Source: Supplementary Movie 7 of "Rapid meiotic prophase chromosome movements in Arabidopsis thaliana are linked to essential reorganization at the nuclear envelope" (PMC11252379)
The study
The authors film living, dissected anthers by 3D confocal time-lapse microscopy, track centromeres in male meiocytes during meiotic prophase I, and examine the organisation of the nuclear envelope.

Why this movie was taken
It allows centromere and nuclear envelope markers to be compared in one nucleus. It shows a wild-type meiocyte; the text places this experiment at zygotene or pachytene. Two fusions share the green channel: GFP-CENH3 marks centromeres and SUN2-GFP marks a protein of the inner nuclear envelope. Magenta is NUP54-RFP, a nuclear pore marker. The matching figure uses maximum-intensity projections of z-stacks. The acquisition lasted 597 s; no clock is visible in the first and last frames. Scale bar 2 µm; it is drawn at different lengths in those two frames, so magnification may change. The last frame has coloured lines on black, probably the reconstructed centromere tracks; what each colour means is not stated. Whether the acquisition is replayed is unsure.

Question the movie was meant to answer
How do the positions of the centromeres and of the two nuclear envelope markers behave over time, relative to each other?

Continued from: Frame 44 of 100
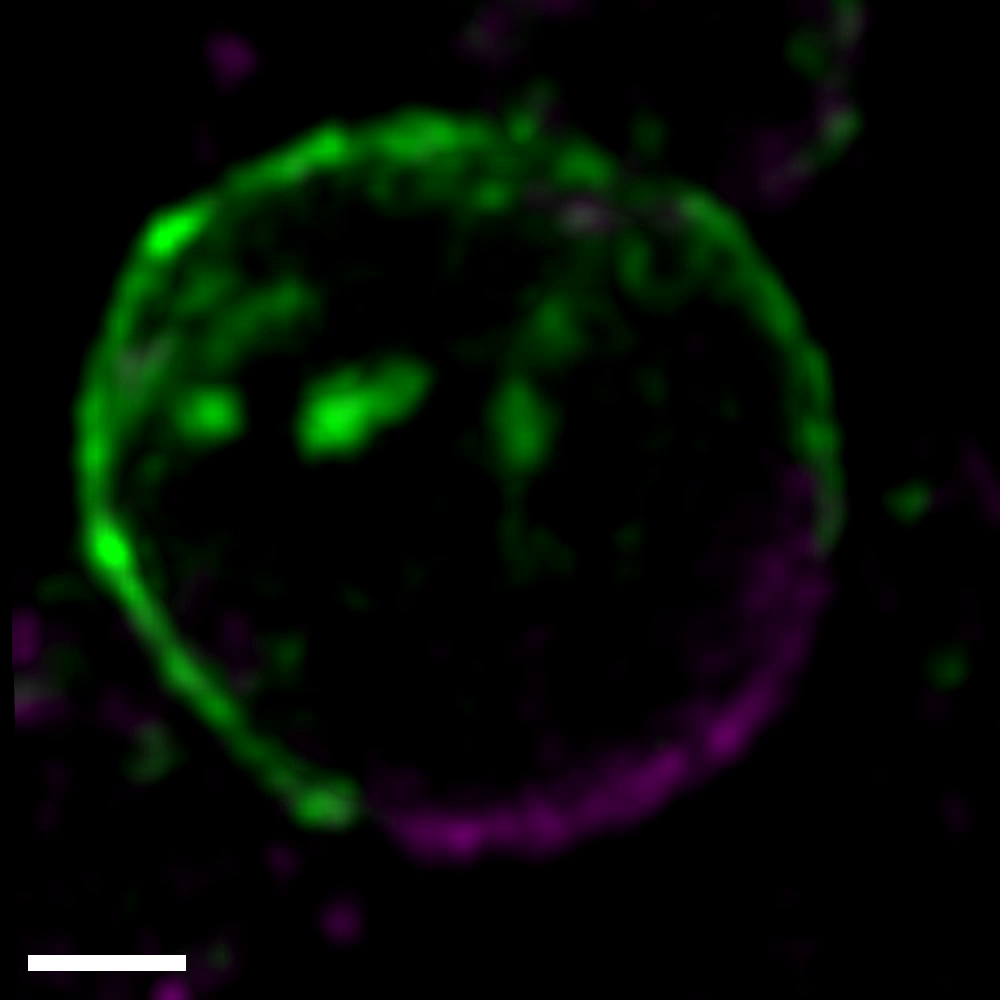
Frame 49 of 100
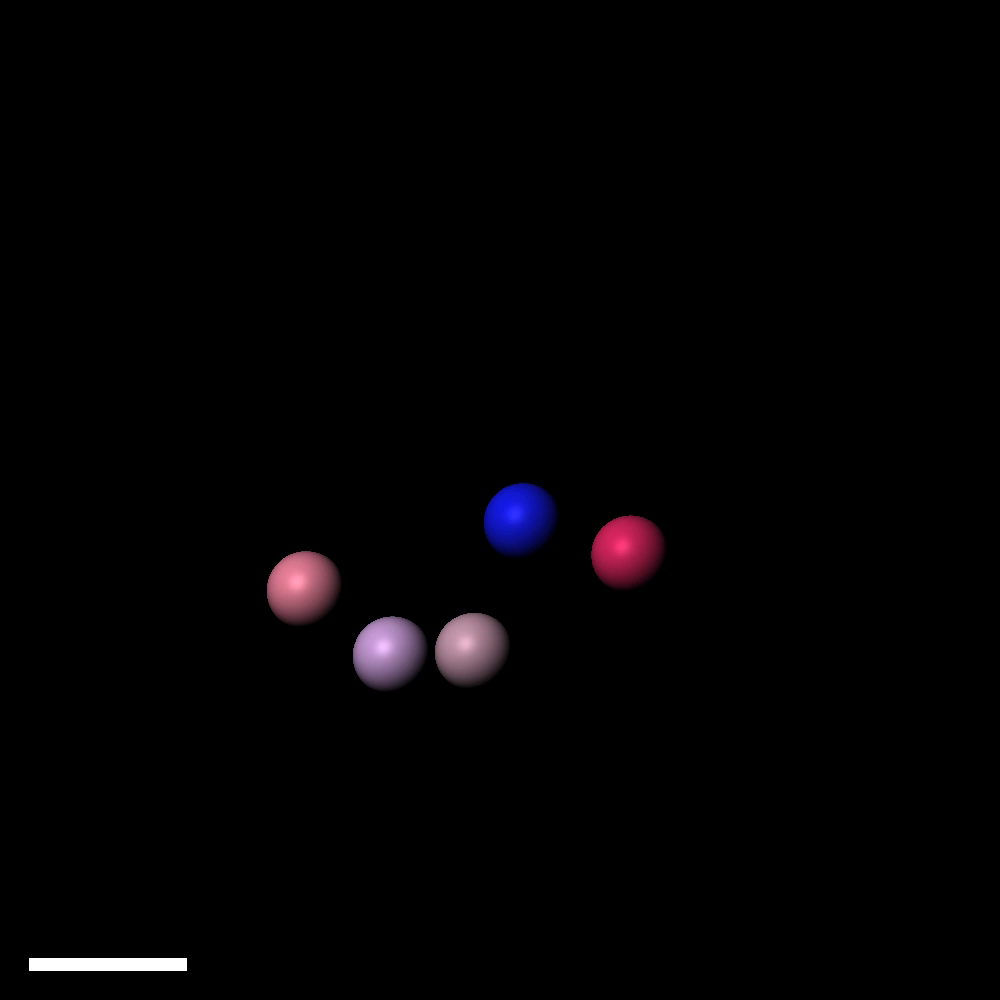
The centromeres make one more clockwise step beneath the envelope before the live record ends. The compact CENH3 signal moves about 0.7 µm up the SUN2-lined flank and merges in view with faint patches there, while the third interior spot covers a similar distance clockwise. The lobed signal stays almost in place and its lobes draw together, so these chromosomes still move unequally. Both SUN2–NUP54 boundaries hold.

The movie then switches to five spheres without envelope markers, which are reconstructed centromere tracks. Three spheres sit where the compact, lobed and flank signals lay at the very start and two on fainter patches there, so this is a replay from the beginning; the jump is not movement, and sphere size says nothing about centromere size. Five tracks fit the four or five signals expected once Arabidopsis's ten centromeres have paired (PMC3330102), although the tracking could have missed or merged some.

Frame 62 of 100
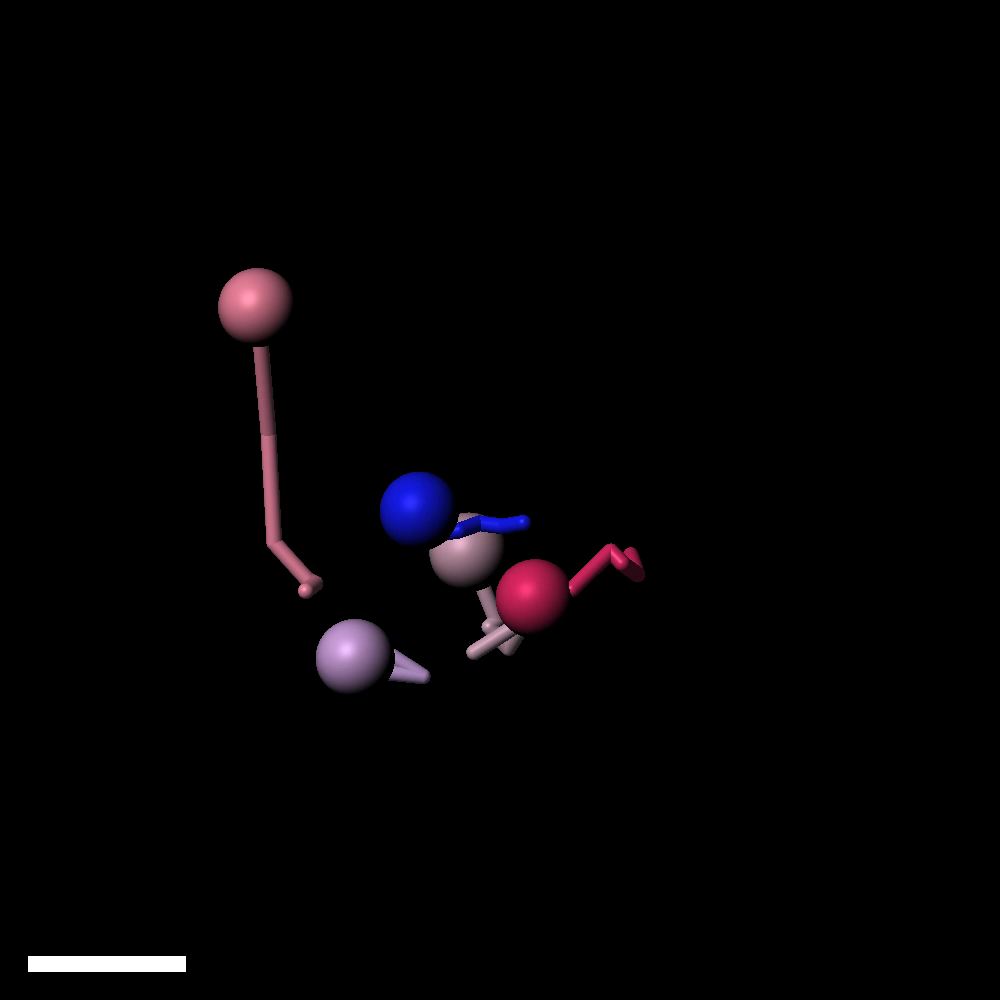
The centromeres move independently at first, then most of them swing the same way, with one making a sustained run. The track nearest the presumed SUN2-lined flank stays almost still, then covers about 3.5 µm along a nearly straight path, mostly in the last two recorded steps. The others travel less: two shift about 1.3 µm, one steadily and the other after a short zigzag; one reverses and ends only 0.5 µm from its start; the fifth wanders, then moves nearly 1 µm.

Such unequal speeds and reversals fit chromosomes pulled through separate, intermittently engaged attachments but loosely coupled by chromatin. The shared late direction suggests clockwise circulation, although nuclear drift may contribute, and without envelope markers the tracks cannot show sliding past SUN2.

The long run resembles the flank spot's early live journey, supporting a replay of the same recording. One centromere passes behind another, so apparent closeness here can reflect different depths rather than contact.

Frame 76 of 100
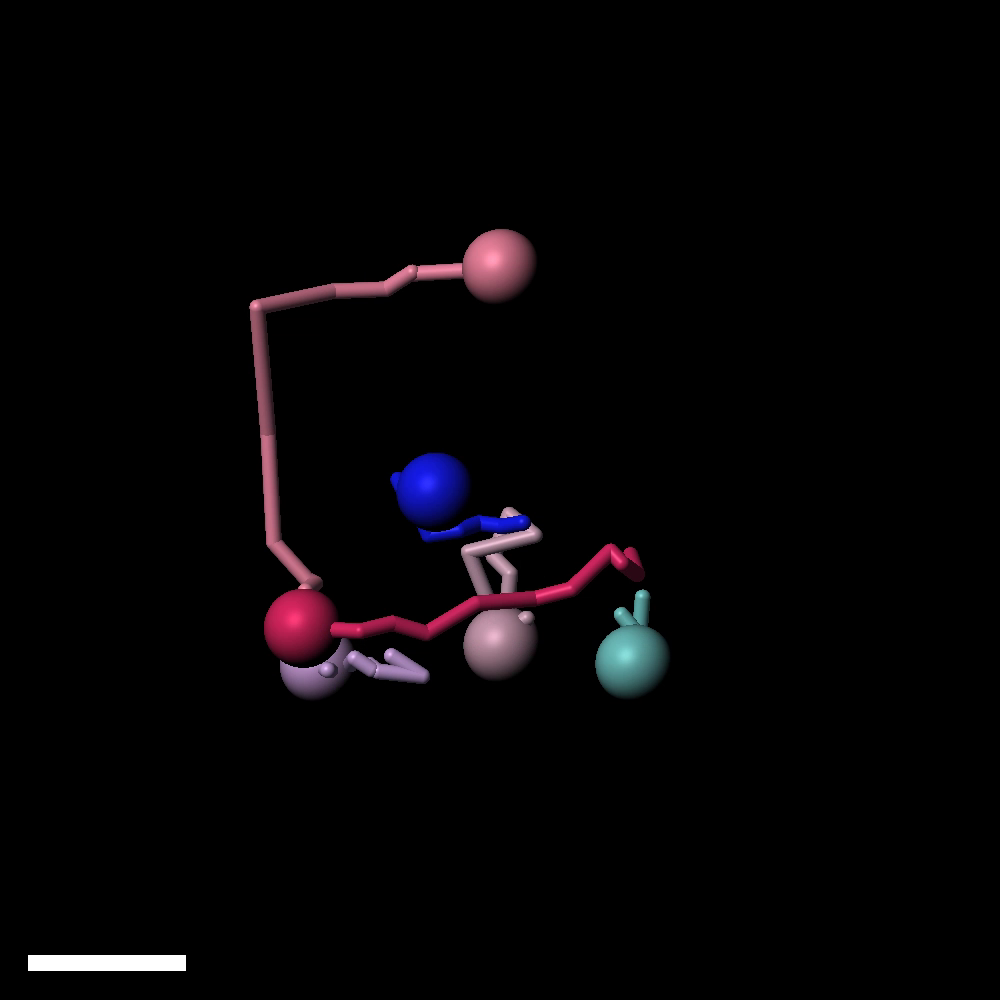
Two centromeres make long clockwise runs while those nearer the middle travel less or change direction, so this is not one rigid turn. The centromere that had climbed the presumed SUN2 flank turns sharply and crosses the upper side by about 3 µm, in an early surge, a near stop and a last jump. A second also covers about 3 µm, but steadily; from its place within the live outline it starts well inside the nucleus and works outward toward the flank, ending near where the first began. Both probably follow pulls from separate attachments, though only the first stays near the outline throughout and drift is not removed. The second's steady run resembles the compact signal's in the live record.

The most central track shifts and partly returns, and its neighbour zigzags before moving about 1.2 µm net against the circulation and outward.

A sixth track appears, well away from the other spheres, so my reading of five fully paired signals was too firm: one may have been unpaired, merged or missed, or SUN2 may have been tracked.

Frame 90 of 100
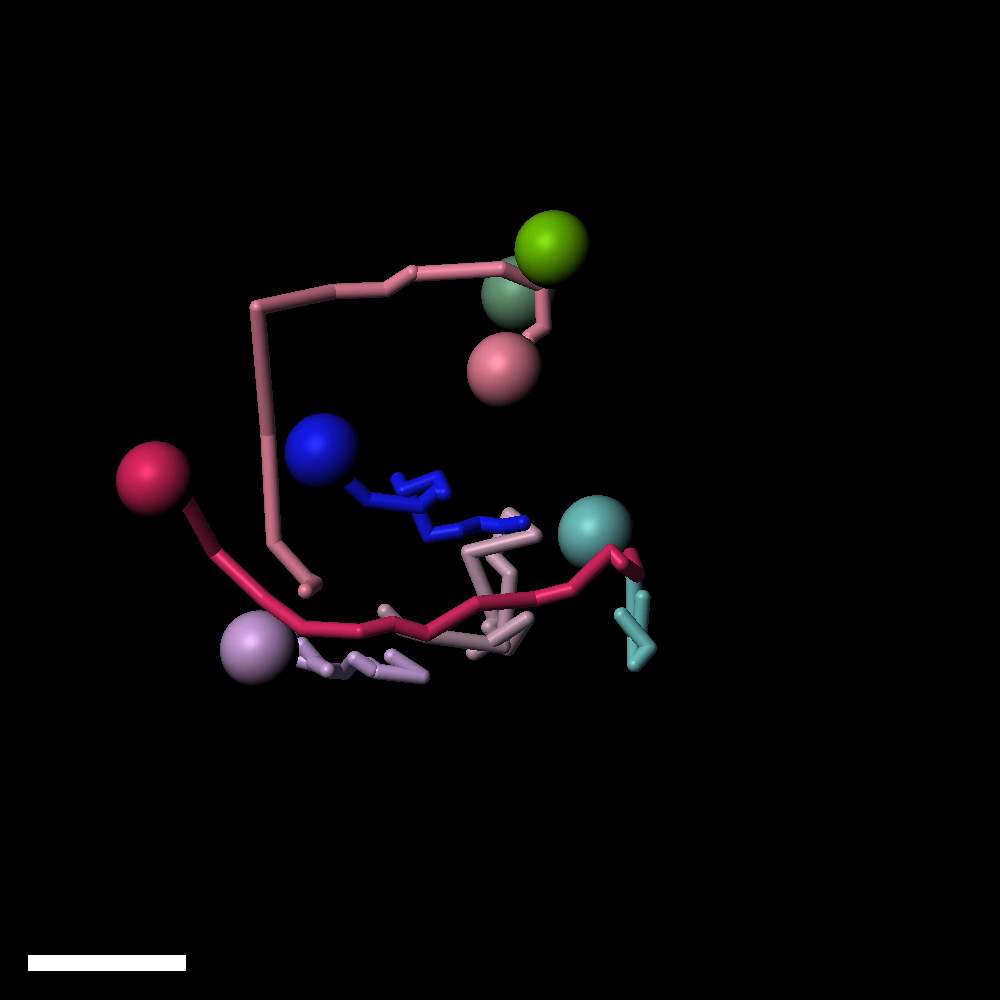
The centromeres keep moving under separate pulls. The outermost one climbs the SUN2 flank by about 2.6 µm in three quick steps and then nearly stops. The one on the upper side rounds the far corner clockwise, then turns inward. The central centromere moves 1.5 µm toward the flank, while one on the far side travels 1.7 µm inward and against the circulation. About 0.6 µm of the movement toward the flank is drift of the whole nucleus. Opposed directions like these rule out a simple in-plane turn of the whole nucleus, and fit force engaging and releasing at different attachments.

The speeds and turns match the live compact, lobed and far-side signals in sequence, as a replay should. The lobed signal then corresponds to a single track.

One lower track is lost after moving 1.6 µm toward the flank, and two spheres appear together at the upper side, making seven. They lie along the faint strand that joined the third interior spot to the rim in the live record. They could be newly resolved centromeres, but that strand may be SUN2, so the count is not a reliable measure of pairing.

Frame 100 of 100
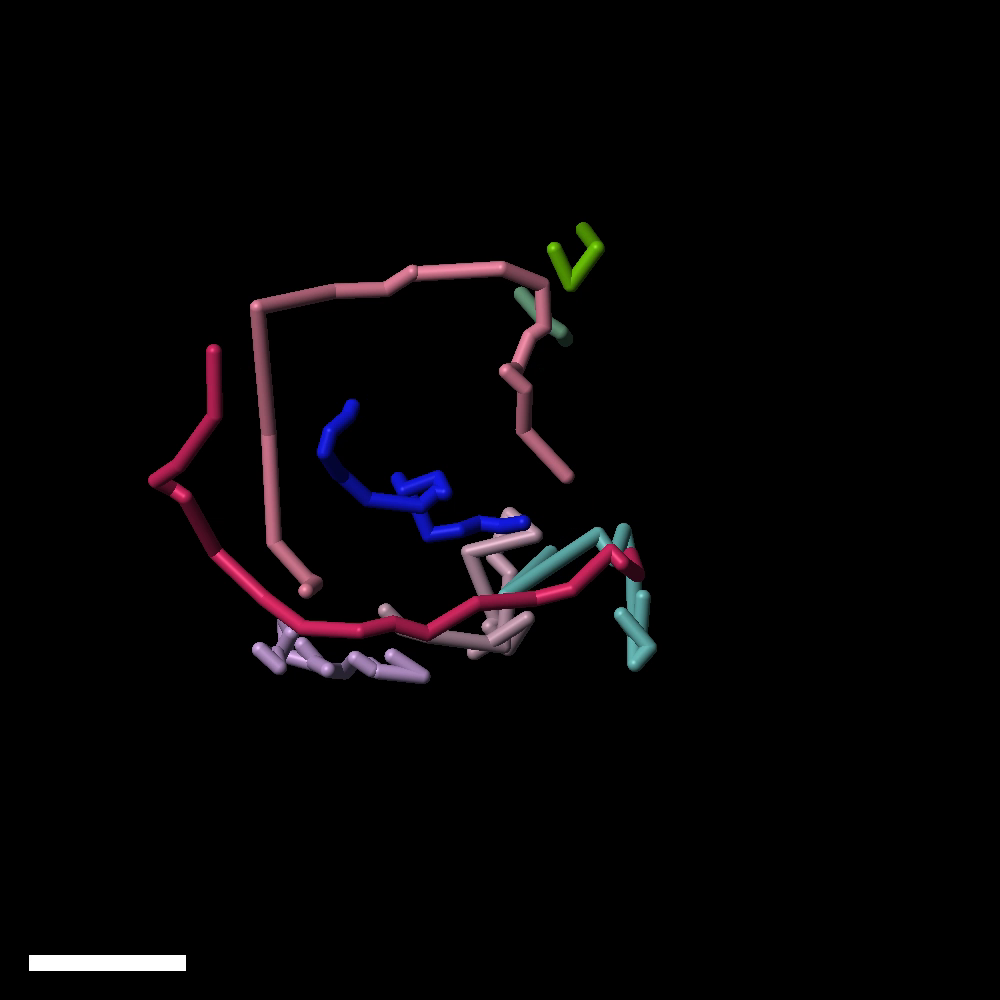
The two long-travelling centromeres surge clockwise on opposite sides of the nuclear centre, speeding up over three recorded steps, as expected if shared force builds or drag falls. One climbs the presumed SUN2 flank by 1.8 µm while bending inward, and the other, by now well inside the outline, descends by about 1.6 µm. The central centromere curves the same way but covers only 0.7 µm. The lower far-side one jumps 1.4 µm, recoils about halfway and stalls, as if an attachment slipped or stretched chromatin pulled back. The signal beneath that track is faint in the live record, though, so it may have switched objects. The lowest track shifts little. The late-appearing upper tracks are too short to identify.

The spheres vanish because the tracks end. The two long paths, each roughly 9–11 µm in projection, together sweep most of the way round the nuclear centre, averaging about 1 µm per minute if they span the acquisition. That is a minimum, because positions were recorded only about every half minute and depth is hidden. With the live SUN2–NUP54 boundaries almost fixed, centromeres most likely circulate beneath a stable, polarised envelope through separate attachments; the cytoskeletal drive remains inferred.

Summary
In meiosis generally, SUN proteins help pass cytoskeletal force through the nuclear envelope to chromosomes. This zygotene or pachytene meiocyte keeps its envelope polarised throughout, with SUN2 lining most of the rim and NUP54 filling the remaining arc, while centromeres circulate beneath it. The live half (to frame 48) holds 19 time points; if they span all 597 s, they are about half a minute apart.

By about 3 min (frame 16) the compact, lobed and flank CENH3 signals move clockwise. Their spacing then changes, so the turn is not rigid. Between 7 and 8 min (frame 36) the compact one nears the SUN2-lined rim and slows, then surges again near 9 min.

The later spheres replay the same 19 time points. Three start on those signals and two on faint patches. They show that the upper interior spot of frame 36 is very probably the flank centromere, carried over the upper side and then inward. The two longest paths are 9–11 µm, at least 1 µm per minute, while the nucleus itself drifts about 1.2 µm. In the paper's Movie 2, neighbouring somatic centromeres only jitter in place while those of a meiocyte sweep round the nucleus, so such travel is not general jostling of the anther.

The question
Centromeres change position relative to the envelope, whereas SUN2 and NUP54 keep complementary territories. Frames 1, 16 and 36 show this best: both visible boundaries stay within about 0.3 µm of their places once drift is removed (about 0.5 µm over the whole recording), while the compact centromere travels nearly 5 µm to the SUN2-lined flank. Frame 100 shows the unequal, partly opposed paths, which exclude a simple turn of the whole nucleus in this plane. NUP54 dims by nearly half, but so do the spots outside the nucleus, so this is probably bleaching.

The movie answers clearly for these two boundaries and the brightest centromeres. It answers only partly for the rest, because CENH3 and SUN2 share a channel, projection hides depth, and the tracks lack envelope markers. Force and attachment are not shown.

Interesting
First, the reconstructed tracks run near the rim only on the SUN2-lined side, which could mean that pore-rich envelope lacks attachments. However, a faint untracked spot slides from the SUN2 arc to well inside the NUP54 crescent, nearly 3 µm between frames 6 and 29. It may be a dim centromere or a SUN2 patch, so passage there is not excluded. My confidence is low, with one nucleus and depth hidden. In maize, SUN2 gathers into a half-belt that includes the clustered telomeres at zygotene (PMC7438012), so polarity of this kind has a precedent. Mapping centromere-to-envelope distances in 3D across many nuclei, with CENH3 in a separate colour, would test this.

Second, two centromeres make long clockwise runs with pauses, while the central lobed signal travels less and others reverse. Force may engage intermittently and reach some chromosomes indirectly, as proposed for yeast telomeres (PMC8656277). The unequal motion is fairly certain in projection, its cause is not. Faster 3D imaging, SUN-deficient meiocytes, and separate depolymerisation of microtubules and actin would help.

Third, the lobed signal changes shape and tilt yet is followed as one track. It could be two centromeres held together, or one being stretched. I favour two, with moderate to low confidence. Higher-resolution imaging with chromosome-specific labels and a synapsis marker could distinguish these, and clarify the unreliable track count.

